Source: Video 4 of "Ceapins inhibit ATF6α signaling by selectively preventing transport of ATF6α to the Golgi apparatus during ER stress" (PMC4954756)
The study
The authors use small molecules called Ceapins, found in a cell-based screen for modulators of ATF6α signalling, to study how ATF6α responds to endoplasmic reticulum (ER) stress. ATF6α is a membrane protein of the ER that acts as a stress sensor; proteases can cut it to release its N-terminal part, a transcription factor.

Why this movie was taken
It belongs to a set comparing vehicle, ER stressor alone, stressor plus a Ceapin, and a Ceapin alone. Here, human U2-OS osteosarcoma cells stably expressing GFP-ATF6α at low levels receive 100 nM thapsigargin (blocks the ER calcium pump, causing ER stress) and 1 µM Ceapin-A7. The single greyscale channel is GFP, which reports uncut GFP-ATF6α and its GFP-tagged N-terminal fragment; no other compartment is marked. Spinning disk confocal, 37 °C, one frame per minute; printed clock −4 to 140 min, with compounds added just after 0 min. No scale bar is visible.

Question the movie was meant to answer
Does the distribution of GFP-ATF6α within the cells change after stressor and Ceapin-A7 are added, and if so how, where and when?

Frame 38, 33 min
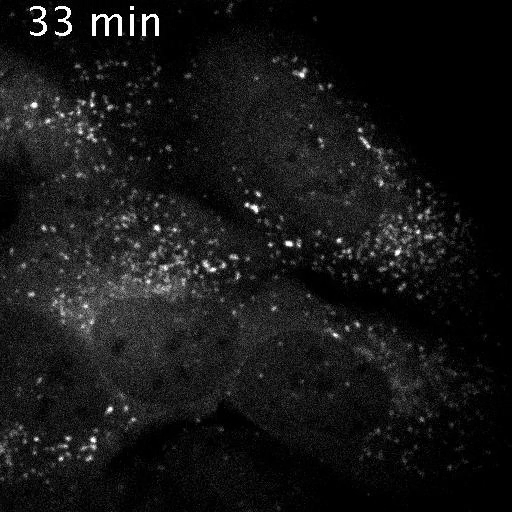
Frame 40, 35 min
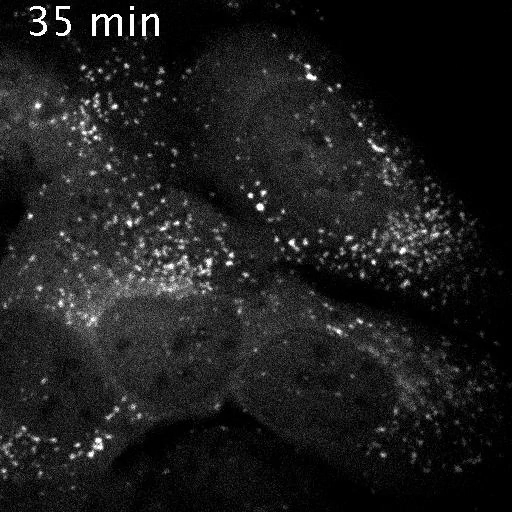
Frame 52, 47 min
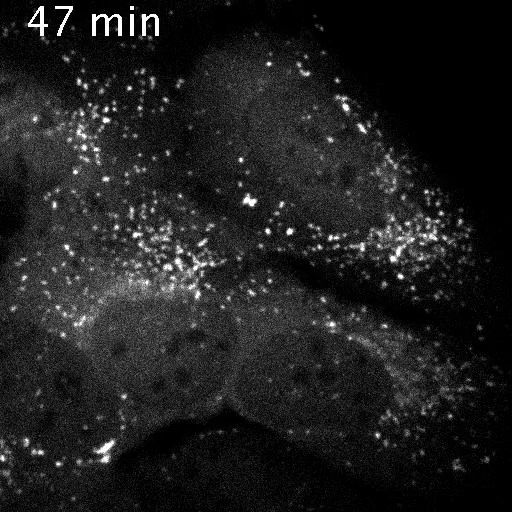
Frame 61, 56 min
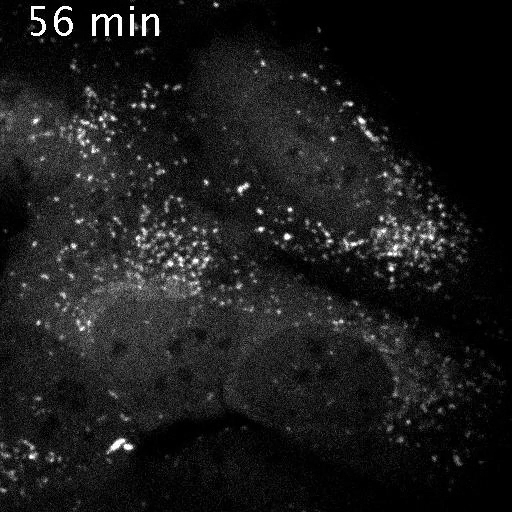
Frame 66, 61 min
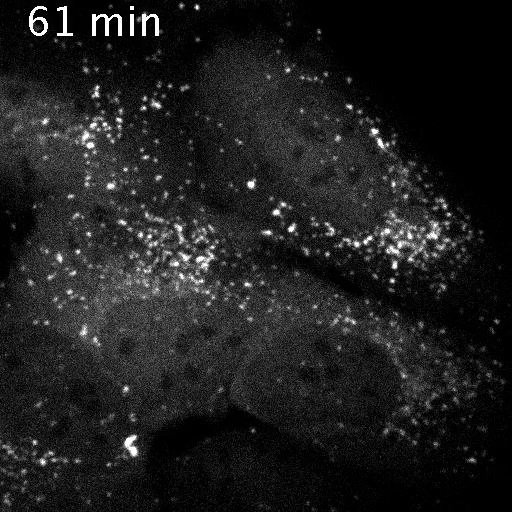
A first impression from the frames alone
A juxtanuclear mesh-like haze emerges in one cell at about the time stressor alone would deliver sensor to the Golgi. Seen: at 12-20 min this area holds mainly scattered dim foci. From about 24-35 min a textured haze becomes visible beside the nucleus. It persists, and is denser and partly confluent around 97-127 min. The notes treat it as remaining ER, but its late appearance is not explained by a pool that was simply left behind. Inference: some sensor may escape capture and reach the Golgi region in this cell, since thapsigargin alone gives juxtanuclear patches by about 24-30 min according to the notes. ER reorganisation, crowded small foci or a change of plane could also do it.

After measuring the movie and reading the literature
Haze beside nucleus mostly recovers an earlier glow
The haze beside this cell's nucleus is real, but the same spot glowed before the drugs and dimmed for about ten minutes first, so the movie gives no good evidence that the stress sensor escaped to the Golgi, although without a Golgi marker it cannot rule that out.

ATF6α sits in the ER and, under stress, moves to the Golgi to be cut. Ceapins trap it in foci. The first reader saw a haze appear beside one nucleus when stressor alone would deliver ATF6α to the Golgi, and asked whether some had escaped.

The direct test cannot be run: this movie has no Golgi or ER marker and no z-stack. What can be tested is whether the haze is new, confined to one cell and dependent on stressor.

It is real but not new. The zone was bright with diffuse, ER-like signal before drug (12, 34). Its between-foci level relative to nucleoplasm was 0.82, fell to 0.60 at 10-14 min and returned to 1.05 at 45-55 min (37), modestly above its start; raw 23, 14, 26 (22). Part of the dip may be focus, since nucleoplasm, nucleolar contrast and periphery fall too (22). The later dense stage is bright foci: the 95th percentile nearly doubles while the background is little changed (17, 22).

It is not one cell only. Two of three cells in this movie dip and return; the third dips and does not recover (37, 40).

Dependence on stressor is mixed. The early dip and return appears in 0 of 3 Ceapin-A7-alone cells, and only one of them rises at all by 45-55 min (37, 40). This counts against a simple 'same without stressor' account and leaves room for a small leak, or for a focus shift peculiar to this movie. Both stressor+Ceapin-A1 cells overshoot without dipping (37, 40). Late crowding does occur without stressor: the juxtanuclear peak rises in 3 of 3 Ceapin-A7-alone and 3 of 3 Ceapin-A1-alone cells (23), although 1 of 2 vehicle cells also brightens. In the cell of interest, lasting inward gathering was not shown (22, 23).

Stressor alone looks different: a compact patch reaching 2.41 times nucleoplasm in one well-placed cell, against 1.15 here (8, 34, 37).

The source paper used markers. Stressor plus Ceapin-A7 at 2.4 h left foci on ER tubules with minimal Golgi overlap (29); its Fig. 3P shows two dense juxtanuclear patches with little giantin visible (25, 30). Endogenous nuclear/ER ratio did not differ between Ceapin-A7 with and without stressor (39). Those are fixed late samples at higher dose, so a brief leak at 1 µM is not excluded. Later work places Ceapin foci at ER-peroxisome tethers (35).

Best reading, about 65%: perinuclear ER signal recovering, with unresolved small foci. Focus or shape change 15%, Golgi leak 12%. The compartment is inferred. The baseline should be the pre-drug frames, not the trough.

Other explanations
1. Golgi escape in part of the cells, about 12%. For: timing overlaps stressor alone; dip-and-return 2 of 3 cells with stressor+Ceapin-A7 versus 0 of 3 with Ceapin-A7 alone; 1 µM is near the 0.59 µM IC50 (19); the authors say Ceapin-A7 'reduced', not abolished, Golgi overlap of endogenous ATF6α (29). Against: opened background/nucleoplasm peaks at 1.15 from 0.89, versus 2.41 from 1.35 in the one well-placed stressor-only cell (37); no compact patch (34); nucleoplasm does not rise at 30-55 min and ends at 30 versus 27-28 before, while Ceapin-A7 alone also rises (62 to 96; 17, 22); source Figs 3P and 4.
2. Focal plane or shape change as the main cause, about 15%. For: nucleoplasm, nucleolar contrast and periphery all dip at 10-14 min (22); shared timing in all 3 cells of the movie, 0 of 3 in the Ceapin-A7-alone movie. Against: at 30-55 min the haze rises while nucleoplasm does not (22, 40).
3. Synthesis/brightening, about 5% as main cause: 1 of 2 vehicle cells brightens strongly (73 to 203), the other falls (120 to 67) (23). Does not explain the dip.
4. Gathering of tethered peroxisomes: could underlie the late foci stage; untested here (co-localisation shown in PMC6588346).

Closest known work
Nearest: PMC4954756 (source, opened). Same: stressor+Ceapin-A7 with giantin marker (Fig. 3P), perinuclear ER and juxtanuclear foci. Differs: fixed at 2.4 h and 5 µM, so a transient at 25-60 min at 1 µM was not tested. Left as new: only the dip and return of between-foci signal in 2 of 3 cells of one movie, possibly partly focus.
PMC6588346 (opened, passages): Ceapin-induced foci co-localise with peroxisomes via ABCD3; no juxtanuclear time course in the passages read. PMC4954757 (opened, passages): Ceapin-A1 gives 'perinuclear GFP-ATF6α punctae'; S1P inhibitor gives perinuclear Golgi puncta. PMC4954752: search listing only, not opened.

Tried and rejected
My first reading, that juxtanuclear gathering explains the early haze and occurs equally without stressor, was narrowed after measuring five more cells (40): it holds only for late crowding. Early tracking (13) drifted, so boxes were overlaid (16, 40) and shifted or shrunk (22). Peak and peak/ring (23) are poor discriminators: vehicle ring ratios are 1.9-5.2, and two main-movie cells do not rise (3.3 to 3.0; 1.71 to 1.53). The left stressor-only box starts misplaced (17), so its baseline was not used. Late values of the bottom Ceapin-A7 cell (meets image edge) and the left Ceapin-A1 cell (partly off-frame) are insecure. The stressor-only movie has a dark, probably defocused frame 21 (16). Central Ceapin-A1-alone cell: 0.74, 1.20 at 10-14, 0.99, then 0.71 late, another time course (40). Stressor+Ceapin-A1: upper cell 1.05, 1.21, 1.36, late 0.66 (40); lower 1.07, 1.05, 1.16, late 0.78 (37), so an overshoot without a dip in both.

